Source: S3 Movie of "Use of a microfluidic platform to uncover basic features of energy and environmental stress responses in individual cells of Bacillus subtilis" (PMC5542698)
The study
The authors grow Bacillus subtilis in a microfluidic device under constant medium flow, switch to medium containing a stressor, and follow activity of the general stress-response sigma factor σB in single-cell lineages for many generations.

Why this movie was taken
It is one of a series with different doses of CCCP, an inhibitor of oxidative phosphorylation that depletes ATP (energy stress); 55 µM is the highest dose in the series. Strain MTC1801 is called wild type here, but is immotile (hagA233V) and lacks the blue-light sensor YtvA. Greyscale shows the GFP channel only: mNeonGreen driven by the stress-responsive PrsbV promoter, a reporter of σB activity. Representative lineages grow in vertical side channels, mother cells toward the bottom, the feeding/waste channel at the top. One frame every 10 min, at about 37°C; the clock shows hours:minutes, 00:00 to 26:30. The label "55 uM CCCP" appears when CCCP is introduced. No scale bar.

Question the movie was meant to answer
Does reporter signal in the cells change after CCCP is introduced and, if so, when, how strongly and for how long?

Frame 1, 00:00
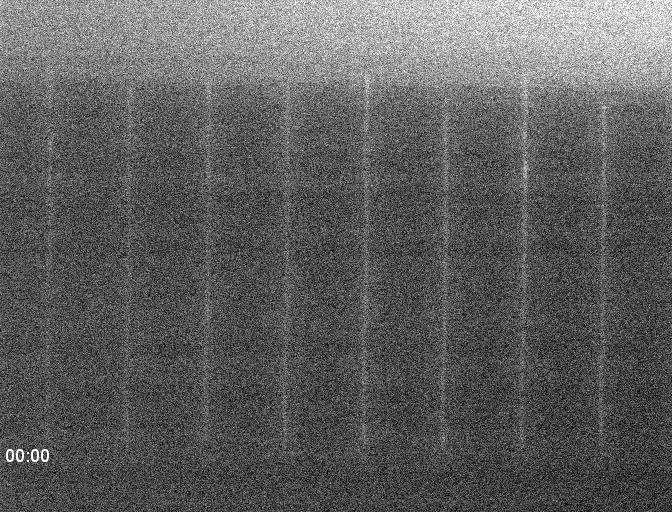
Eight lineages of *B. subtilis* are growing in narrow side channels with σB almost silent. Each file shows only as a faint line of mNeonGreen just above background, and no CCCP label has appeared. In this setup the mother cell stays at the closed end, and growth and division push its descendants toward the feeding channel, where flow carries them away. The haze in that channel probably comes from the medium rather than from σB activity.

From other work, the anti-sigma factor RsbW holds σB inactive in unstressed cells and also uses ATP to phosphorylate RsbV, which keeps RsbV from binding it. CCCP carries protons across the membrane, collapsing the gradient that drives ATP synthesis. Energy stress then acts through the phosphatase RsbP and its partner RsbQ, which dephosphorylate RsbV. RsbV captures RsbW and frees σB, which transcribes its own operon from the reporter's promoter, PrsbV. Low ATP may also weaken RsbW's kinase activity.

The faint signal could be basal promoter activity, autofluorescence or both. One file is slightly brighter in a stretch nearer its open end, possibly a weak spontaneous σB pulse, but one noisy frame cannot establish that. Because mNeonGreen is stable, later signal will reflect synthesis balanced against dilution by growth.

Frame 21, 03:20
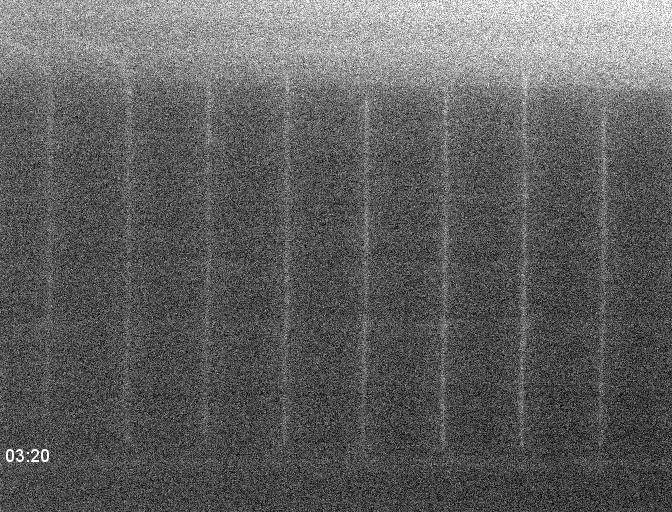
The lineages keep growing with σB essentially off, giving more than three hours of unstressed baseline before any CCCP label appears. Growth shows at the open ends: files repeatedly extend into the feeding channel, where their tips bend the same way, as expected in flow, and later end back at or inside the mouth. One long overhang present at 01:40 was gone by 02:10, so its cells had probably broken away. Such bending strands suggest that daughters stay linked in chains, common in growing *B. subtilis*.

The faint signal stays near its starting level in all eight files. In dividing cells a stable protein would be diluted, so if this is mNeonGreen, slow basal synthesis must be replacing it; autofluorescence remains an alternative. The brighter stretch noted at 00:00 was gone by 00:30, and other weak patches were similarly brief. Export of a slightly brighter cell could explain this, but none is a clear σB pulse.

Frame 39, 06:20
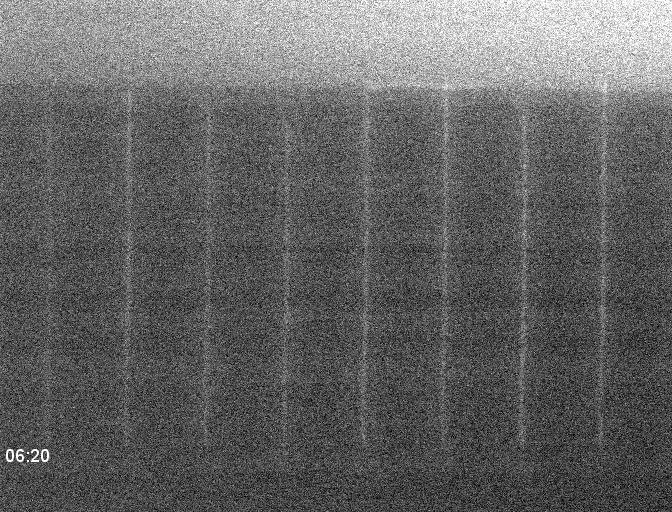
The cells keep growing with σB low, so the unstressed baseline now exceeds six hours and the CCCP label is still absent, but two lineages show weak spontaneous rises. The sixth climbs to about 1.3 times its starting level around 04:00, the rise beginning near its closed end and spreading outward. The second reaches about 1.5 times its starting level near 05:40–06:10, again as a stretch that moves outward. Both look like small σB pulses that growth dilutes and carries away; the other files stay close to their faint level.

Growth continues to push descendants out. The second lineage trailed a long, flow-bent strand into the feeding channel through 04:50. By 05:20 that overhang was gone, with its cells probably sheared away. At 06:20 another faint strand lies along the mouths near the fifth and sixth files, consistent with linked cells leaving a channel.

The otherwise flat signal suggests that confinement and repeated imaging are not broadly activating σB. From other work, blue light can activate σB through YtvA and the stressosome; this strain lacks YtvA, removing that confounder before energy stress begins.

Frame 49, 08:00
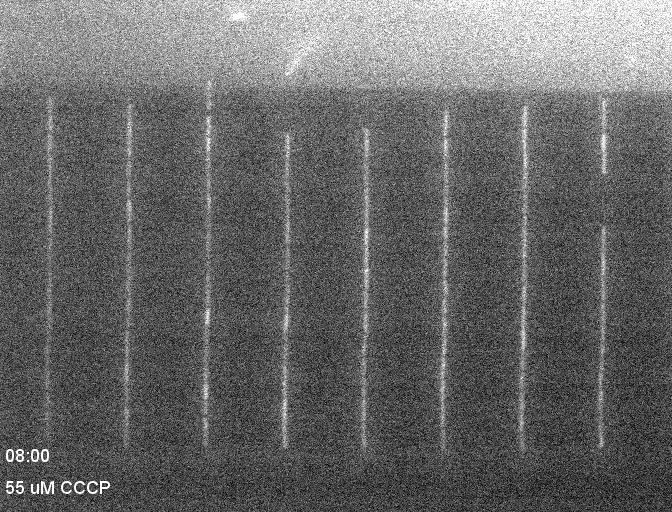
The cells have begun to switch on σB, within about half an hour of CCCP arriving, and their growth has slowed sharply. The label appears at 07:20. Averaged over the eight lineages, PrsbV reporter edges up by 07:40, reaches about 1.6 times its pre-stress level by 07:50 and 2.3 times by 08:00, rising in every file. From 07:40, bright and dim stretches move outward only 7–8% per 10 minutes, against about 33% before stress, so doubling has stretched from roughly 25 to 90 minutes or more. That fits a collapsed proton gradient starving the cells of ATP, which would also let dephosphorylated RsbV draw RsbW off σB. Slower dilution alone could give the first small rise, but the jump after 07:50 needs faster synthesis. The response reaches from the open end to the closed end, with bright and dim stretches suggesting that cells respond unequally.

The fourth and fifth files now end well inside their channels, and a bent strand lies detached beyond the fourth. Chains have probably broken there, and slow growth delays refilling. In the eighth file a dark gap widens between 07:50 and 08:00. The stretch beyond it moves outward but loses its inner end, so a cell or two there probably lysed.

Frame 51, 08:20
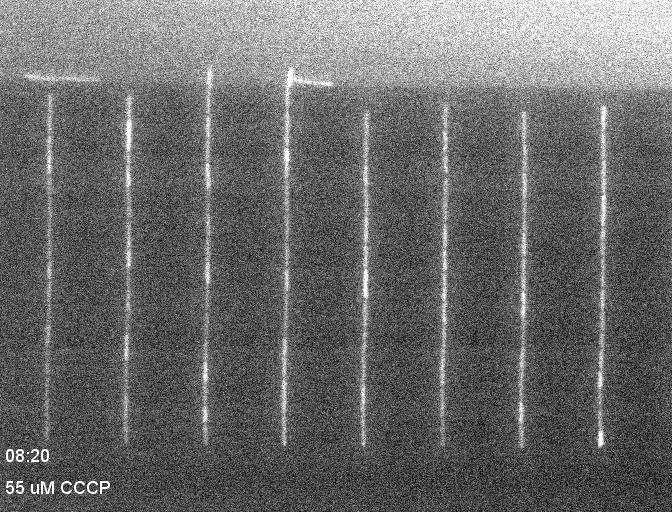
The cells drive σB activity sharply higher about an hour into CCCP, and they do so unequally. PrsbV reporter has risen by another 40% or so since 08:00, to about 3.3 times its pre-stress level, in short bright stretches, about a cell or a few cells long, beside dimmer neighbours. The cell or cells at the closed end of the eighth file are now among the brightest. All cells see the same medium, so this probably reflects cell-to-cell differences in ATP or in the RsbW–RsbV balance, perhaps amplified because free σB transcribes its own operon.

Growth is recovering while the reporter climbs: the files lengthen about 9% between 08:00 and 08:10, then about 20% in the next 10 minutes. To raise signal against that dilution, the cells must be making mNeonGreen roughly three times faster than before stress. The fourth file refilled its channel and reached the mouth within 20 minutes. The eighth file's lower part also advanced and closed the gap without pushing the outer stretch ahead of it, so the gap was by then empty space, not intact reporter-less cells.

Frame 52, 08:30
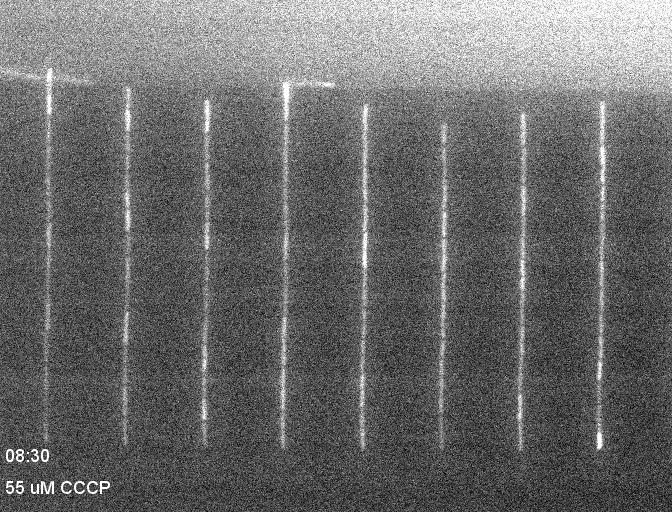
The cells have just passed the peak of their first σB response: the PrsbV reporter falls about 10% in every file between 08:20 and 08:30, while bright and dim stretches persist. Bright stretches shift toward the open end, moving farther the farther they start from the closed end, so cells all along each file are elongating, by about 20% in 10 minutes. That would dilute stable mNeonGreen by nearly as much as the signal falls, so on average new synthesis has dropped back close to its unstressed rate. The mother cell at the closed end of the eighth file remains strikingly bright, consistent with a strong σB response there.

The cells now double in roughly 38 minutes, far faster than just after CCCP arrived but still slower than the 25 minutes or so before it. The return of growth as σB output falls fits recovering ATP; fermentation or substrate-level ATP production may be compensating, though neither is measured.

The third and sixth files end farther back despite this growth, so their outermost cells have probably broken away.

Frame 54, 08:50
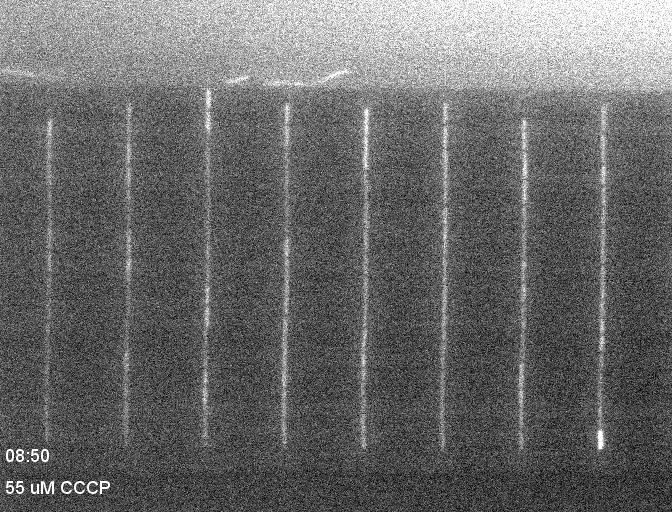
Most cells are easing off σB: their PrsbV reporter dims between 08:30 and 08:50, 70–90 minutes after CCCP arrived, with every lineage lower than 20 minutes before. Bright stretches in the third and fifth files move to about 1.6 times their earlier distance from the closed end, implying a doubling time near 30 minutes, so growth is still speeding up toward its pre-stress rate. Without new synthesis, that growth would dilute stable mNeonGreen to about two-thirds in 20 minutes. Reduced promoter output plus dilution can therefore explain the fading, without reporter degradation. Probably ATP is recovering, or RsbW is regaining control of σB, since σB also raises RsbW through its own operon.

The mother cell of the eighth file is the exception. It stays about as bright as at 08:30, too bright for the display to show further change, and elongates less than the surrounding lineages, so persistent σB activity, slower dilution or both could sustain its signal. Elsewhere, export continues: the first and seventh files shorten as outer cells break away.

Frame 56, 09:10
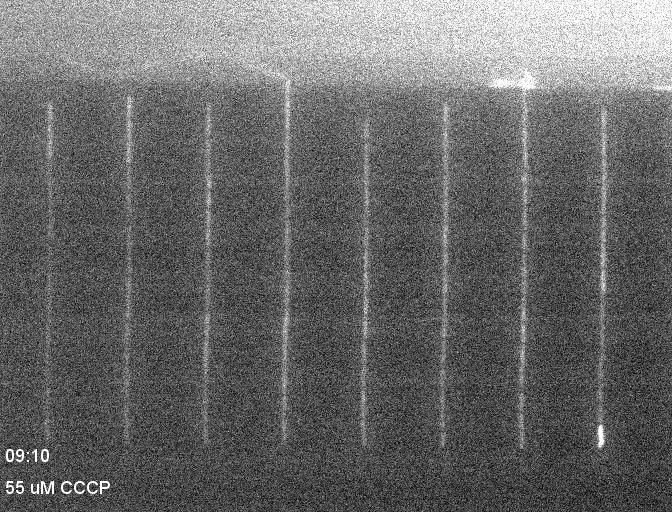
Most cells keep backing away from their first σB response, now about two hours into CCCP. The PrsbV reporter fades further along the first seven files, though the cells still look somewhat brighter than before stress. Part of the loss is export: the bright outer stretches of the third and fifth files have left their channels. The rest fits reduced promoter output plus dilution. The lower edge of a bright stretch in the eighth file moves to about 1.6 times its earlier distance from the closed end, so these cells still double in roughly 30 minutes with CCCP present.

The eighth file's mother cell, or closely paired cells, stays very bright but lengthens only about 20%, against some 60% for its lineage. Slow dilution helps keep its signal high; continued σB activity probably does too. Its dim immediate neighbour suggests a cell-intrinsic cause, perhaps lower ATP, though which comes first, slow growth or σB, is unresolved.

The fourth and seventh files trail flow-bent chains into the feeding channel.

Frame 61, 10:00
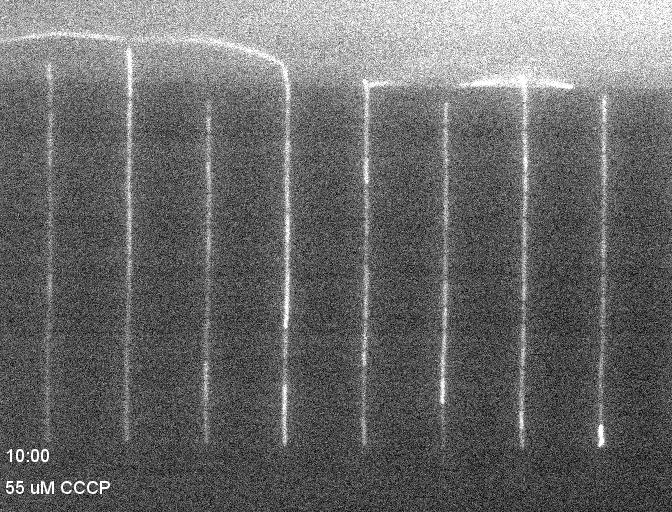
The cells are entering a second, more uneven σB response, about two and a half hours into CCCP. The PrsbV reporter fades to about 1.6 times its pre-stress level by 09:30, then climbs in all lineages, clearly by 09:50, to about 2.8 times by 10:00. That remains below the first response on average; only the fourth lineage clearly exceeds it. There, a dim stretch separates two bright ones. Such sharp boundaries suggest cell-by-cell or short-lineage switching, probably sharpened by σB feedback on its own operon.

Growth nearly stops just beforehand: bright edges move out only 3–7% per 10 minutes from 09:40 to 10:00, in all lineages that can be followed, versus 20–30% earlier. Flow probably stalled. At 09:40 and 09:50 the fourth chain points straight outward and loose cells in the feeding channel stay put; by 10:00 chains bend again. Interrupted supply may thus have added to CCCP stress. Reduced dilution helps the rise, but the sudden brightening needs new synthesis.

The eighth file's bright mother has barely lengthened since 09:10, suggesting near-arrest. In the sixth file the closed-end cell brightens with its lineage to 09:50, then abruptly loses its signal by 10:00, too fast for dilution, so it probably lysed.

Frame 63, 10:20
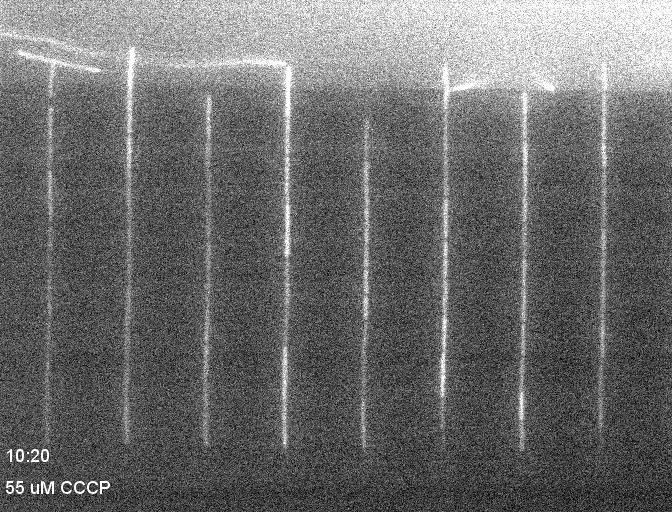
Most cells hold the second σB response to about 10:10, when the PrsbV reporter averages three times its pre-stress level, and have begun to leave it by 10:20 while growing fast again. Boundaries between bright and dim stretches in the fourth and fifth files move to about 1.6 times their earlier distance from the closed end, implying a doubling time near 30 minutes. Reporter nonetheless stays high in much of the second, fourth, sixth and seventh files, so these cells are still making mNeonGreen against that dilution. The fifth file has lost its bright outer cells by export.

The eighth file's very bright, near-arrested mother disappears between 10:00 and 10:10. Dilution could not clear it in 10 minutes, and descendants block its exit, so it most likely lysed and released its mNeonGreen; lysis itself is not seen. Its faint neighbours continue the lineage and begin to extend into the closed end.

The sixth file's dim end segment gains less than 20% in length although its neighbours grow quickly. Having just lost its own closed-end cell, that file probably first fills the vacated space, so this need not mean slow growth.

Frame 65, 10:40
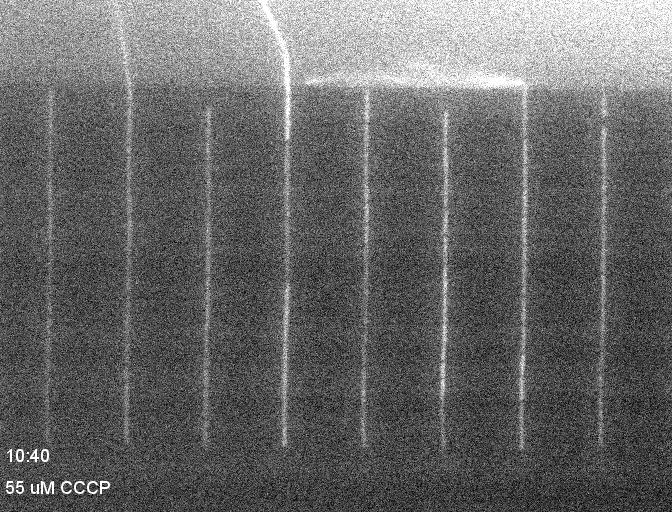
Most cells are stepping down from the second σB response, with the PrsbV reporter at about 2.3 times its pre-stress level. In the fourth file, both bright-dim boundaries move to about 1.6 times their distance from the closed end, again a doubling time near 30 minutes. The inner bright stretch lengthens and fades together, as expected if PrsbV output has fallen and growth is diluting stable mNeonGreen. The second file also dims, partly because its bright outer cells have been pushed out. ATP recovery or renewed RsbW control could explain the shutdown.

The seventh file's bright stretch lengthens and moves outward by a similar factor, leaving dimmer cells at the closed end, so part of this pattern is inherited reporter rather than current σB activity. In the sixth file the bright-dim boundary barely moves, because the dim cells below it are still filling the space left by the lost mother; their dimness and short reach are not evidence of arrest. The eighth lineage likewise has grown back down to its closed end by 10:40.

By 10:40 the second and fourth chains point more directly outward, hinting that flow has changed again, and growth has slipped from about 30% to 22% per 10 minutes.

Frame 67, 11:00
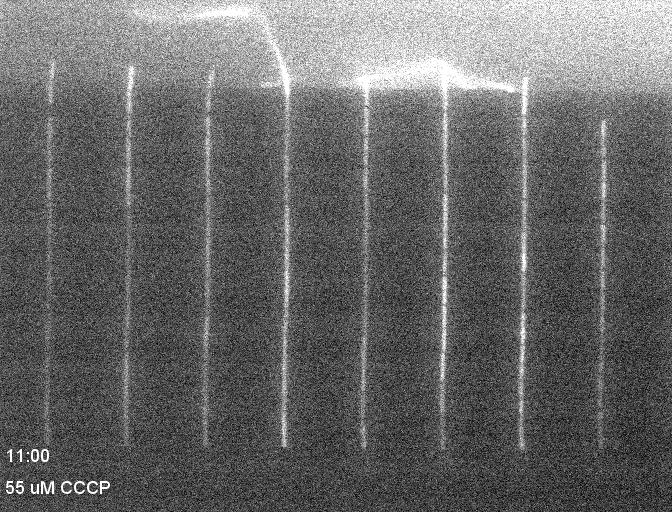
The cells are switching σB on again, in a third rise about 3.5 hours after CCCP arrived. PrsbV reporter climbs in all eight files, from about 2.3 to 2.7 times the pre-stress level on average. It climbs most in parts of the fourth, sixth and seventh files, including the previously dim closed end of the seventh, so those cells must be making new mNeonGreen. The rise is patchy and weaker in the first, third and fifth files.

A brief slowdown precedes the rise. Lineages lengthen only about 10% between 10:40 and 10:50, then roughly 30% by 11:00. As around 09:50, slow growth follows chains pointing straight outward, then chains bend again as σB output increases. Intermittent supply, added to CCCP, could therefore be driving these pulses, but that is only a correlation, and no loose cells stand still here as they did at 09:40–09:50.

The sixth file's dim end segment lengthens by about a third, mostly after 10:50. With the space left by its lost mother refilled, its growth now pushes the rest of the file outward. Meanwhile, the second file loses its overhang and the eighth its outermost cells, probably by chain breakage.

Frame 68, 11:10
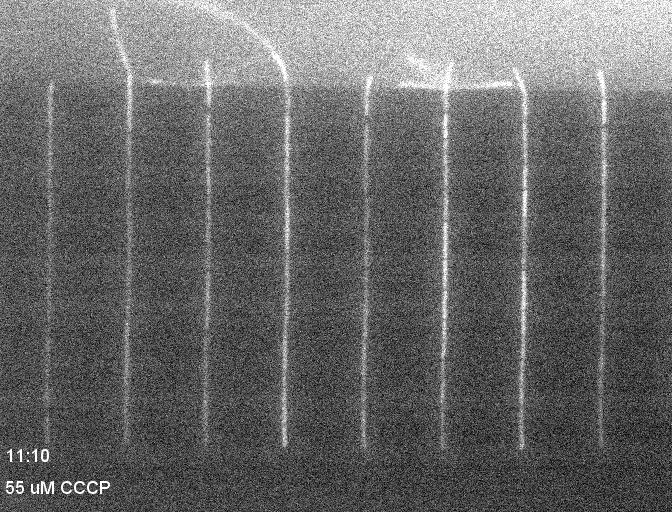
The cells are sustaining the third σB response while growing very fast. Bright-dim boundaries in the sixth and seventh files move to about 1.3 times their distance from the closed end in 10 minutes, implying a doubling time near 25 minutes. Without new synthesis, that growth would dilute stable mNeonGreen to about three-quarters. Much of the fourth, sixth and seventh files stays nearly as bright, so their PrsbV promoter is probably still active and roughly balancing dilution. The other files remain weaker.

The sixth file's dim end segment also lengthens by nearly 30%, keeping pace with its neighbours, so the cells that replaced the lost mother are growing normally. The eighth file refills its channel to the mouth.

The crowded strands outside the fifth to seventh files have thinned, leaving a shorter chain along the mouths. The second file's new overhang points mostly outward and the fourth's bends more gently, so flow may have weakened again. If intermittent supply drives these pulses, growth should slow next; it has not yet.

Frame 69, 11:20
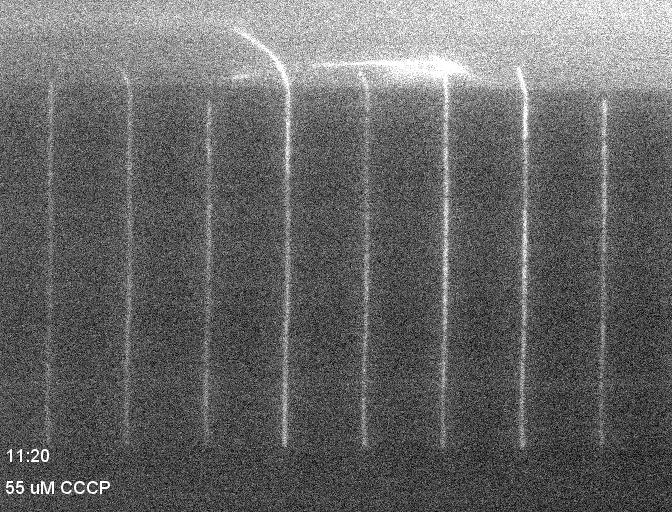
Most cells appear to be leaving the third σB response while still growing fast. The lower edge of a bright stretch in the seventh file moves to about 1.3 times its distance from the closed end, again a doubling time near 25 minutes. PrsbV reporter fades modestly along the sixth and seventh files and in parts of the fourth. The fall looks no larger than this growth would cause by diluting stable mNeonGreen, so promoter output has probably dropped, although a small focus change could contribute.

My suggestion that weakening flow would be followed by slower growth is not supported here. The fourth chain still bends, and bright strands sweep along the mouths of the fifth and sixth files, so flow may simply not have faltered.

The second file loses most of its overhang, the fourth chain shortens, and the third and eighth files now end inside their channels. Breakage of linked chains, rather than reporter loss, explains those missing outer cells.

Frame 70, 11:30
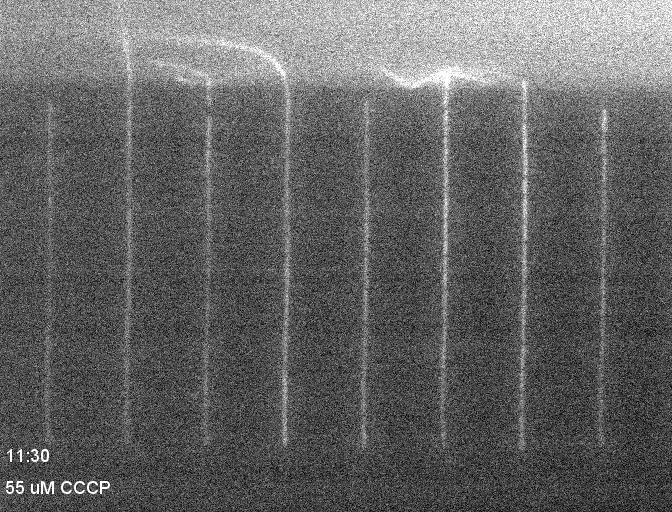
The cells keep growing fast while the third σB response winds down. PrsbV reporter fades further in nearly all files, by about a fifth in the sixth and a tenth to a sixth in the fourth and seventh, including the fourth's overhanging chain. The fifth file changes least, so the decline is not perfectly synchronous. At this growth rate dilution alone would remove about a quarter in 10 minutes, so the cells are making little more reporter than before stress.

The second file lengthens by at least 20% in 10 minutes, reaching far into the feeding channel, and the third refills its channel and trails bent strands. Bright cells in the seventh file also move outward. Meanwhile the fifth and first files end farther inside their channels, so outer cells have probably broken away.

The second chain points straight outward while the third and fourth bend at the same moment. Chain direction alone is therefore a poor gauge of flow, which weakens the case for interrupted supply at 10:40–10:50. The stall at 09:40–09:50 does not depend on it, since loose cells also stood still then.

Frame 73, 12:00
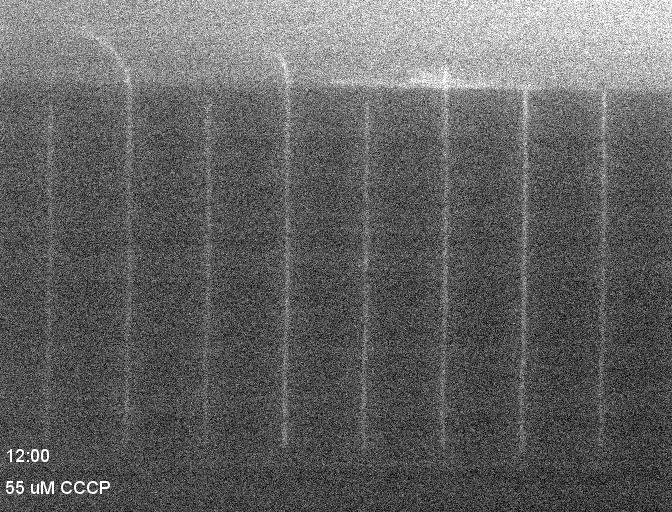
The cells have largely shut down the third σB response while growing fast, nearly five hours into CCCP. PrsbV reporter fades step by step in all files, including the eighth, and by 12:00 averages only about 1.2 times its pre-stress level. The fourth lineage, especially near its closed end, keeps most, about one and a half times its own earlier level; the seventh keeps somewhat more than the rest.

Growth explains much of the loss. Lineages lengthen by about a third per 10 minutes, close to the unstressed rate, which implies a doubling time near 25 minutes. Without synthesis, half an hour of such growth would leave about 40% of stable mNeonGreen, so basal promoter output plus dilution is sufficient. Between 11:40 and 11:50 the seventh lineage pushes bright outer cells into the feeding channel. That bright chain is gone by 12:00, so export removes some reporter too.

CCCP has so far been accompanied by three shared σB rises rather than steady activation. Each came during or just after a spell of slowed growth and ended as growth recovered, as expected if ATP first falls and is then regained, though ATP is not measured.

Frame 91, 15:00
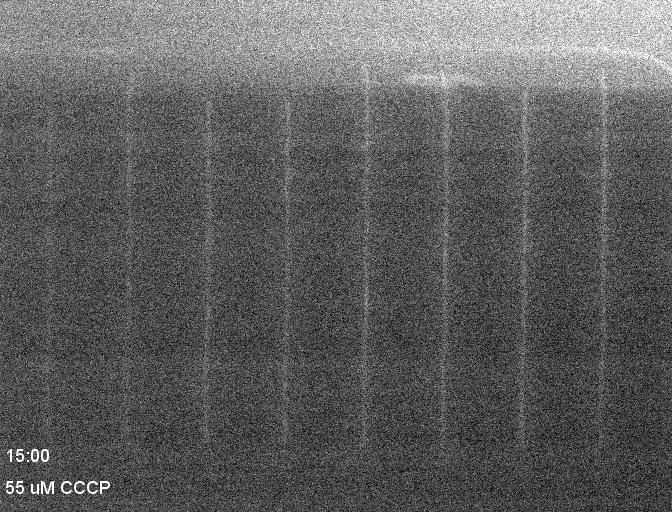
The cells are settling into low σB activity despite continuous CCCP, with no further response shared across lineages up to about 7.7 hours after it arrived. PrsbV reporter is back at its pre-stress level on average from about 12:40. Probably the cells have adjusted their energy balance, or RsbW again holds most σB.

The clearest exception is the seventh lineage. Its closed-end cells brighten by 13:30, the bright stretch spreads and shifts outward by 14:00, and by 15:00 the file is dim. This looks like a local σB pulse in or near the mother, followed by growth that dilutes mNeonGreen and carries inherited reporter out. The fourth lineage shows a weaker pulse: a short stretch a little above its closed end brightens at 14:00, then lengthens and moves outward until it blends in by about 14:40. Both show that σB can still be activated, one lineage at a time.

Other files repeatedly lose and regain their outer ends, so growth continues. From 13:30, a long bent chain enters the feeding channel from beyond the eighth file, probably from an unseen lineage; it is not evidence of σB activation in these eight.

